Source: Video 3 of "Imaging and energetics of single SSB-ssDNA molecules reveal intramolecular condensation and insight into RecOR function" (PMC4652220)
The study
The authors image single molecules of single-stranded DNA (ssDNA) coated with the E. coli ssDNA-binding protein SSB, and use magnetic tweezers, to test how salt and the SSB-interacting proteins RecO and RecR affect the complex. This is purified DNA and protein in a microfluidic chamber; there are no cells.

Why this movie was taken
It is a salt-pulse test with no free SSB in solution. Denatured, biotinylated bacteriophage λ DNA, coated with SSB labelled with Alexa Fluor 488, is tethered to streptavidin-coated glass, stretched by continuous buffer flow and imaged by TIRF microscopy. Free SSB was washed out first. Sodium acetate goes from 0 to 400 mM, then back to 0. Recording starts when the pump is turned on; about 40-50 s are needed to flush the dead volume in the lines. Brightness reports labelled SSB. Single greyscale panel; printed clock 0 to 508 s, 255 frames (about 2 s apart); scale bar 2 µm. Flow direction in this view is not stated.

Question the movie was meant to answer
Without free SSB, do the length and brightness of the molecule change when salt is raised and then removed, and if so, how?

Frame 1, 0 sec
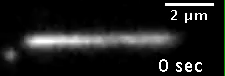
The system is one long strand of λ ssDNA coated with *E. coli* SSB, a homotetramer that wraps ssDNA around itself. Flow drag pulls the tethered strand out against this wrapping and the strand's own elasticity, so its length reports compaction, while Alexa 488 brightness mainly reports how much labelled SSB is bound.

In earlier bulk work, low salt favours a mode in which a tetramer occludes about 35 nt through roughly two subunits, and higher salt favours 56-65 nt wrapping through all four. A strand packed in the 35-nt mode can wrap fully only if some tetramers leave. With free SSB washed out, any lost protein cannot be replaced from solution, so the pulse tests whether bound SSB can rewrap reversibly or must exchange.

At clock 0 the complex is extended and coated along its whole length, spanning about 6.3-6.4 µm with no clear bare gap. The pump has just started, so this is the zero-salt baseline, presumably rich in 35-nt mode, though the image cannot show the mode directly. The brighter, sharper end is probably the tether, held close to the glass in the TIRF field, and the fainter, blurred end the free one. The separate spot nearby is probably labelled material stuck to the glass.

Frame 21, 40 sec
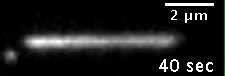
The SSB-ssDNA complex holds its zero-salt state, as expected while the lines are still clearing their 40-50 s of dead volume, so the sodium acetate has probably not yet reached it. The strand stays close to 6.3 µm and coated from end to end. Only its faint end shifts back and forth, by about 0.1 µm typically and a few tenths at most, with no net trend, while the bright end stays put. This supports the earlier tether assignment: tension from flow drag is highest at the anchor and falls toward zero at the free tip, where thermal motion shows most.

Brightness along the strand flickers but shows no overall loss, either by itself or relative to the stuck spot. With no free SSB to replace departing tetramers, most of the labelled protein must therefore stay bound over these 40 s, and the strand does not bleach measurably faster than the spot. The steady length also suggests no large net change in wrapping. Later changes can be judged against this baseline.

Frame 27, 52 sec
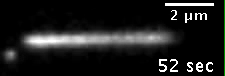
The SSB-ssDNA complex shows no clear response yet, although the clock has now passed the expected 40-50 s of dead volume. The strand stays about 6.2-6.4 µm long and coated throughout. Its free tip sits slightly shorter at 52 s, but it was as short at 44 s and then re-extended, so this cannot yet be told from thermal motion. Brightness also only flickers, so there is no evidence of net SSB loss.

The delay is only approximate, and the salt front is probably blurred by mixing in the lines, so sodium acetate may be absent or just beginning to rise at the molecule. If some has already arrived, it has not yet produced a resolvable net change in wrapping. The frames cannot separate late arrival from a slow response, because salt itself is not visible.

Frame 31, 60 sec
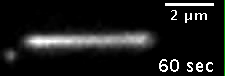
The SSB-ssDNA complex is now compacting, which is probably its first response to the arriving sodium acetate. The free end draws back at each step, shortening the strand from about 6.2 to 5.4 µm in 8 s, roughly 0.1 µm per second. That is a sustained retreat several times larger than the earlier thermal jitter. The anchored end and the stuck spot stay put, so neither drift nor a slipping tether explains it.

The likely cause is that higher salt screens the charges limiting wrapping, so tetramers take up more ssDNA, shifting from 35-nt toward 56-65-nt wrapping. A lone tetramer can switch between its widest modes too fast to resolve (PMC4582245), but on crowded long ssDNA fuller wrapping can wait for neighbours to leave, at about 0.1 per second (PMC7897507). The gradual pace could therefore follow a blurred salt front or crowded rewrapping. Screening of the DNA itself or weaker flow could contribute.

The strand stays coated, with a blunter, brighter tip and no drop in label relative to the stuck spot. Large-scale SSB loss is therefore not evident.

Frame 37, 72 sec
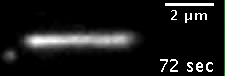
The SSB-ssDNA complex keeps compacting, at a somewhat slower pace and with no plateau. The strand shortens from about 5.4 to 4.6 µm over 12 s, about 0.07 µm per second, or roughly two-thirds of the previous rate. The free tip retreats until 70 s and sits at the same place at 72 s, a pause within its usual jitter. In total the complex has lost over a quarter of its starting length.

The strand stays continuously coated. Its middle and distal parts grow brighter per unit length, by a third to a half relative to the stuck spot, in step with the shortening, as expected if the same label is drawn into less space. Retained tetramers are therefore probably wrapping more ssDNA, perhaps using bare stretches between them. If the strand began fully packed, some SSB would have to leave; a small loss, of the order of a tenth, cannot be excluded.

The mild slowing could mean that salt is rising less steeply or that the easily wrapped ssDNA is being used up. These frames cannot separate the two.

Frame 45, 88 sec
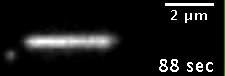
The SSB-ssDNA complex keeps compacting. The strand shortens from about 4.6 to 3.8 µm over 16 s, now roughly 40% below its starting length. More than half of the retreat comes by 78 s; the free end then creeps in about half as fast while the anchored end holds.

The strand stays unbroken, and its distal part grows brighter until it nearly matches the anchored part. The stuck spot looks dimmer as the strand grows denser, which suggests that the display is scaled to each frame, so brightness is best judged against the spot. On that basis the distal strand holds nearly twice its original label per unit length, and total label is unchanged to within about a tenth. Labelled SSB is therefore being packed more densely, and retained tetramers are probably still taking up ssDNA as salt rises. Tension is lowest toward the free end, so wrapping should meet least resistance there, and a shorter strand feels less drag, which may aid further compaction. Charge screening of any bare ssDNA could add to this.

Some tetramers may have left to make room for wider wrapping, but only a small share.

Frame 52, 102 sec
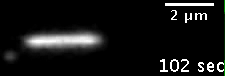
The SSB-ssDNA complex is still compacting and is now about half its starting length. The strand shortens from about 3.8 to 3.3 µm over 14 s as the free end creeps inward, with little outward fluctuation and the anchored end holding. The pace, about 0.04 µm per second, is roughly two-thirds of the average since 60 s, so compaction is slowing but has not reached a plateau. Such a drawn-out, graded response fits many tetramers rewrapping as salt rises, rather than one abrupt collapse, although slow rearrangement along the strand could look similar.

The distal part brightens until, at 102 s, it matches the anchored part. The stuck spot looks dimmer again as the display follows the denser strand; measured against it, label per unit length keeps rising all along the strand, while total label stays within about a tenth of the start. Retained SSB is therefore being drawn closer together as it probably wraps more ssDNA, and any net loss of tetramers so far must be small, unless the spot is bleaching alongside.

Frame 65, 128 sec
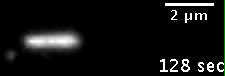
The SSB-ssDNA complex is still compacting, with no plateau yet. The free end draws in progressively, shortening the strand from about 3.3 to 2.3 µm over 26 s, a little over 60% below its starting length. The pace averages slightly less than before 102 s, and no outward fluctuation of the tip stands out, while the anchored end holds.

Retained tetramers are probably still taking up ssDNA as salt rises or as slower regions rearrange. Shortening this large may not come from 35-nt to 56-65-nt wrapping alone. Screened, more flexible ssDNA between tetramers and falling drag on the shorter strand could add to it, and closer contacts between tetramers are possible.

The strand remains unbroken and bright along its length, with a blunt, densely labelled free end. Label per unit length, judged against the stuck spot, rises by about 1.4-fold, much as the strand shortens, so most labelled SSB stays bound. Its brightest core is at the display limit, so a loss of around a tenth could pass unnoticed.

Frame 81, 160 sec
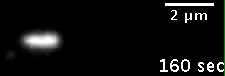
The SSB-ssDNA complex is still compacting at a slower but nearly steady pace, with no clear plateau. The free end draws in while the anchored end holds within the blur, shortening the strand from about 2.3 to 1.6 µm over 32 s. Optical blur is now a large share of that length, so earlier percentage shortenings, and the roughly 75% here, are probably underestimates.

Wider wrapping alone now looks insufficient. If the λ strand is full length, about 750 fully wrapped tetramers, each 5-6 nm across, would span roughly 4 µm in a single row. The complex is therefore probably also coiling or folding, helped by charge screening and weak drag on so short a strand. Contacts between tetramers are possible but not shown.

The stuck spot dims further because the display follows the denser complex, so the strand brightens even more relative to it than it appears to. That fits denser packing of retained SSB. More of the core is now at the display limit than before, so modest protein loss would remain hidden.

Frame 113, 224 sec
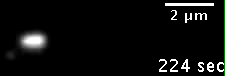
The SSB-ssDNA complex is approaching its most compact state and is probably close to a plateau. The strand shortens from about 1.6 to 1.1 µm over 64 s. It loses about 0.2 µm in the first 10 s, then progressively less, and barely changes between 214 and 224 s. The free end still does nearly all the moving.

Salt has probably levelled off near its maximum, or retained tetramers have little accessible ssDNA left to wrap or fold. The complex also appears about 0.8-0.9 µm wide, mostly from optical blur, so further compaction could go unseen. There is no re-extension, so no sign yet of salt being removed.

The complex remains a single dense body, which confirms that much labelled SSB stays bound. Because so much of the core is at the display limit and the stuck spot is now very faint, tetramer loss or bleaching of a quarter or so could be missed.

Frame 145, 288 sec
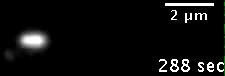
The SSB-ssDNA complex passes through its most compact state and may be starting to re-extend. It shortens only marginally more, from about 1.1 to 1.0 µm by 246 s, and stays there until about 260 s. The free end then creeps outward again, reaching about 1.2 µm by 288 s, while the anchored end and stuck spot hold within the blur.

The change is only 0.1-0.2 µm, close to the blur limit and earlier tip jitter, so it is tentative; its steady outward direction makes it more than a single fluctuation. Sodium acetate is probably beginning to fall, weakening charge screening and loosening folds or contacts between tetramers. Some may be returning toward 35-nt wrapping, but a rise in flow could look similar.

Much labelled SSB remains bound, but the saturated core still hides modest loss. Further re-extension would test whether compaction reverses.

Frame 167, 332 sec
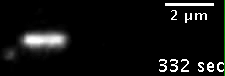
The SSB-ssDNA complex is now clearly re-extending, so its compaction is at least partly reversible without free SSB, and the tentative reading at 288 s holds up. The free end moves outward, lengthening the strand from about 1.2 to 1.9 µm over 44 s, with the fastest gain in the last 8 s, while the anchored end roughly holds.

Falling sodium acetate is probably weakening charge screening, so folds open and tetramers may release some ssDNA toward 35-nt wrapping. The longer strand also feels more drag, which could speed its opening. The pulse timing favours salt removal, although increased flow is not excluded.

A slightly dimmer middle appears by 324 s, and by 332 s much of the distal half falls below the display limit, so retained SSB is spreading over more length and opening may be uneven. The stuck spot looks about twice as bright as at 288 s as the display follows the thinning strand. Relative to that spot, the complex now carries roughly a third less label than at a similar length on the way in. Much SSB clearly survives the salt, but part of it has probably left. Unequal bleaching, or the distal part lifting from the glass, could also contribute.

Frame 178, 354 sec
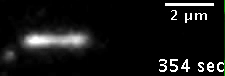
The SSB-ssDNA complex keeps re-extending, and faster than before: the free end moves out at nearly every step, taking the strand from about 1.9 to 2.9 µm over 22 s while the anchored end holds. Falling sodium acetate is probably still releasing folds and some wrapped ssDNA, with growing drag helping.

The opening is uneven. A dimmer stretch in the middle lengthens between the dense anchored part and a dense mass that rides outward with the free tip, then begins to spread by 354 s. The middle feels the drag on everything beyond it, whereas tension near the tip is too weak to pull out folds. The anchored part should feel most tension, so its persistent brightness may reflect closeness to the glass or extra attachments.

Labelled SSB still bridges the whole strand. Relative to the stuck spot, however, total label is still about a third below its level at a similar length during compaction, and it does not fall further in this interval. The lower level is therefore not just uneven packing, and some SSB has probably left, unless the strand has bleached more than the spot.

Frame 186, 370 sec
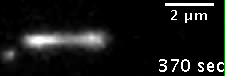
The SSB-ssDNA complex keeps re-extending at a similar pace, regaining just over half its starting length. The free end advances nearly steadily while the anchor holds, taking the strand from about 2.9 to 3.6 µm over 16 s. Falling salt and growing drag probably keep opening folds, while some tetramers may release ssDNA toward 35-nt wrapping. No sudden jump suggests one large fold giving way, though small steps would blur together.

Most of the new length appears in the middle, which lengthens and dims, consistent with opening where the strand carries the load of the distal part. The tip mass only flickers between spread and compact, so its spreading at 354 s was not sustained.

At a similar length during compaction, around 88-102 s, the distal half nearly or fully matched the anchored part; now the middle and tip are dimmer. Relative to the stuck spot the whole strand carries about 40% less label than then, so uneven packing cannot be the full explanation. Some SSB loss is likely, although stronger bleaching of the strand or lifting from the glass could contribute.

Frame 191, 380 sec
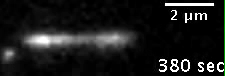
The SSB-ssDNA complex re-extends at its fastest pace so far. The free end advances through the whole interval while the anchored end holds, taking the strand from about 3.6 to 4.6 µm in 10 s, a little over 70% of its starting length. This is about twice the previous rate and close to that of the first compaction around 60 s. Screening length changes most steeply at low salt, so sodium acetate is probably falling through the range where the complex is most responsive, with rising drag helping.

Opening now reaches both dense parts. The tip mass spreads and dims, and the anchored part's saturated core shrinks, leaving a dimmer shoulder. That suggests folds there are yielding too, and some tetramers may be releasing ssDNA.

Labelled SSB still spans the strand without a clear bare gap. At 72 s, at the same length, the middle and distal parts were at least three-quarters as bright as the anchored part; now the middle is about half as bright and the tip about two-thirds. Total label relative to the stuck spot holds through this interval, so this opening is a redistribution of SSB already retained, not a fresh large loss.

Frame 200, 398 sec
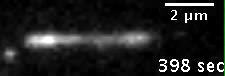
The SSB-ssDNA complex is still re-extending, but at less than half the previous pace. The free end takes the strand from about 4.6 to 5.3 µm over 18 s, just over 80% of its starting length, while the anchored end holds. The tip gains by 388 s, hesitates until 392 s, then advances again by 398 s. That unevenness is near the tip's thermal jitter, so it need not mean discrete openings.

The slowing probably means that most easily opened folds are already out, with the strand's elasticity and remaining wrapping increasingly balancing drag. Salt may also be falling more slowly.

Opening remains uneven: the middle lengthens and dims again, while a dense mass still rides near the free tip, where tension is lowest. The anchored core stays bright on the display but, relative to the stuck spot, does not regain what it lost by 380 s, and its shoulder keeps dimming. The yielding there was therefore lasting.

Labelled SSB still spans the strand without a clear bare gap, and total label relative to the spot is steady, so the protein that survived the high-salt phase is largely holding on.

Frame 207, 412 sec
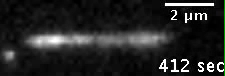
The SSB-ssDNA complex is still re-extending slowly, and thermal jitter at its free tip is again visible against that trend. The tip moves out by 402 s, slips back at 404 s, recovers by 408-410 s, then steps farther out at 412 s, when the strand is about 5.9 µm long. The last step is close to the jitter seen before salt arrived, so the secure gain is about 0.3-0.4 µm, to roughly 90% of starting length. The strand is probably nearing a balance between drag, elasticity and remaining wrapping, with salt largely flushed out.

The distal mass is loosening: labelled SSB there flickers between clumped and spread, and at 412 s covers a longer, more even stretch. Residual folds are probably opening slowly where tension is weakest. The anchored core is loosening too. Its densest region shrinks and shifts toward the free end, and in the last two frames the very end of the strand tapers, drawing its bright edge in by about 0.15 µm. Folds or extra attachments near the tether may be giving way, but two frames are too few to show local SSB loss.

Labelled SSB still spans the strand without a clear bare gap, supporting largely reversible compaction using retained protein.

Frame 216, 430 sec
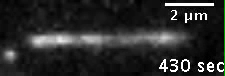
The SSB-ssDNA complex regains its starting length as the last dense regions give way. The free tip moves out quickly to 416 s, slips back at 420 s, then recovers to its farthest point by 430 s. The strand goes from about 5.9 to 6.5 µm and reaches its original 6.3 µm at about 424-430 s. With salt probably largely flushed out, drag is again almost balanced by elasticity and low-salt wrapping.

The dense anchored core, present throughout re-extension, falls below the display limit from 414 s and spreads toward the free end, so folds or attachments there have probably opened. The strand's bright edge at the tether stays about 0.15 µm farther in than before 410 s while the stuck spot holds, so the change there is lasting. It could mean lost label at the tether or a released extra contact. The distal mass still flickers between spread and clumped, so its evenness at 412 s did not last; residual folds probably persist where tension is weakest.

Labelled SSB spans the strand with no clear bare gap. Near-complete label retention is unlikely, because the strand carries only a little over half its starting label relative to the spot. Full recovery of length without free SSB shows that the length change reverses using retained protein, but does not prove that the original wrapping mode returned.

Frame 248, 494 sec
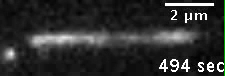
The SSB-ssDNA complex has extended past its starting length and is approaching a new low-salt balance. The free tip draws back slightly by 438-440 s, recovers through 452-472 s and is near its farthest from about 474 to 484 s. The strand ends near 6.9 µm, about 0.5 µm longer than the original 6.3 µm and several times the jitter of the baseline, while the anchored end holds. The gain over these 64 s is slow, under 0.01 µm per second.

Length has recovered more fully than label. Labelled SSB still bridges the whole strand, but relative to the stuck spot every part is dimmer than at clock 0: the anchored and distal parts hold a little under half their original label per unit length and the middle about a third. The dim stretch between the brighter anchored part and the distal mass also has no counterpart at clock 0. Local folds may remain where tension is weakest, or retained tetramers may be unevenly spaced.

Free SSB is therefore not needed for the strand to compact and re-extend. Some tetramers have probably left, although unequal bleaching could mimic that. The extra length could reflect less ssDNA being wrapped, stronger flow or lower residual salt than at the start; it does not show which wrapping mode returned.

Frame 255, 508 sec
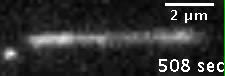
The SSB-ssDNA complex ends the pulse at its low-salt balance, slightly longer than it began. The faint tip reaches its farthest point at 502 s, slips back at 506 s and is out again at 508 s, which is ordinary tip jitter about a steady mean. That mean, near 7 µm, is about 0.6 µm or a tenth beyond the original length, well outside the jitter, so the extra extension is real, although its cause is not visible. The middle remains dimmer than the anchored part and the distal mass.

Without free SSB, the strand therefore shortened and brightened per unit length as salt rose, then lengthened and dimmed as it presumably fell. Retained tetramers probably rewrapped ssDNA and folded together reversibly, without needing replacement from solution. Relative to the stuck spot, however, the strand finishes with only about half its starting label, so a substantial share of SSB has probably left or bleached. Saturation hid total brightness in the most compact state, and the wrapping mode itself was never seen.

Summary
SSB tetramers wrap one strand of λ ssDNA and shorten it, while flow drag pulls it out from its tether, so length reports the balance. The coated strand held about 6.3 µm until 52 s, apart from thermal jitter at its free tip. From 54 s it compacted, probably as sodium acetate arrived, fast at first (0.1 µm per second) and then ever more slowly, with a time constant of about a minute: 3.8 µm at 88 s and about 1.0 µm by 246 s. Higher salt probably let retained tetramers wrap more ssDNA and let the complex fold on itself. Re-extension began tentatively by 288 s, was clear by 332 s, and was fastest at 370-380 s, presumably as salt fell. The original length was regained at about 424-430 s and then exceeded by roughly a tenth.

Compaction drew label together fairly evenly, but opening was patchy. Brightness has to be judged against the stuck spot, because spot and background change opposite to strand density, as expected if the display was scaled frame by frame.

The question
The movie answers clearly for length. Without free SSB, the strand shortens when salt is raised (0, 88 and 288 s) and returns to at least its starting length when salt is presumably removed (380 and 508 s). Protein replacement from solution is therefore unnecessary.

For brightness, label becomes denser during compaction, then spreads out and dims. Total label relative to the spot is nearly unchanged until about 160 s, cannot be followed in the saturated compact state, is about a third lower by 332 s, and ends at about half. Labelled SSB still spans the strand at 508 s. In the companion 100 mM pulse, recorded over a similar time, the strand ends only about 5-25% lower relative to its two stuck spots, so ordinary bleaching is unlikely to explain all of the drop here. Wrapping mode is not visible.

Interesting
1. The complex probably folds beyond wrapping. If the λ strand is full length, fully wrapped tetramers in one row would span about 4 µm, yet it reached about 1 µm; the companion 100 mM pulse stopped near 4 µm. In bulk, contacts between one tetramer's C-terminal tip and another's core drive SSB condensation, though ssDNA inhibits it and acetate weakens it in crowded solution (PMC11947617), so coiling of flexible ssDNA is a rival cause. Folding: fairly sure; cause: unsure. Test: SSB lacking its C-terminal tips, varied salt and force in tweezers.

2. Opening does not retrace compaction. At 72 s (4.6 µm) the middle and distal parts were at least three-quarters as bright as the anchored part; at 380 s, at the same length, a half-bright middle separated denser ends. The anchored core gave way only at 410-416 s. Folds may persist where tension is low or extra contacts hold, or SSB may have redistributed. The pattern: fairly sure; cause: unsure. Test: repeated pulses, slow salt ramps and different flow rates.

3. SSB probably leaves at high salt without preventing length recovery. Crowded tetramers are known to leave long ssDNA once free protein is removed, letting the rest wrap more fully (PMC7897507), and 400 mM salt could push this further. Loss: moderately sure, since lifting from the glass or label landing on the spot could mimic it. The final extra length need not follow from the loss: the companion 100 mM strand also ended longer than it began, with much less dimming, so flow or residual starting salt may be responsible. Test: unsaturated raw intensities, no-salt bleaching controls and adding differently labelled SSB afterward.

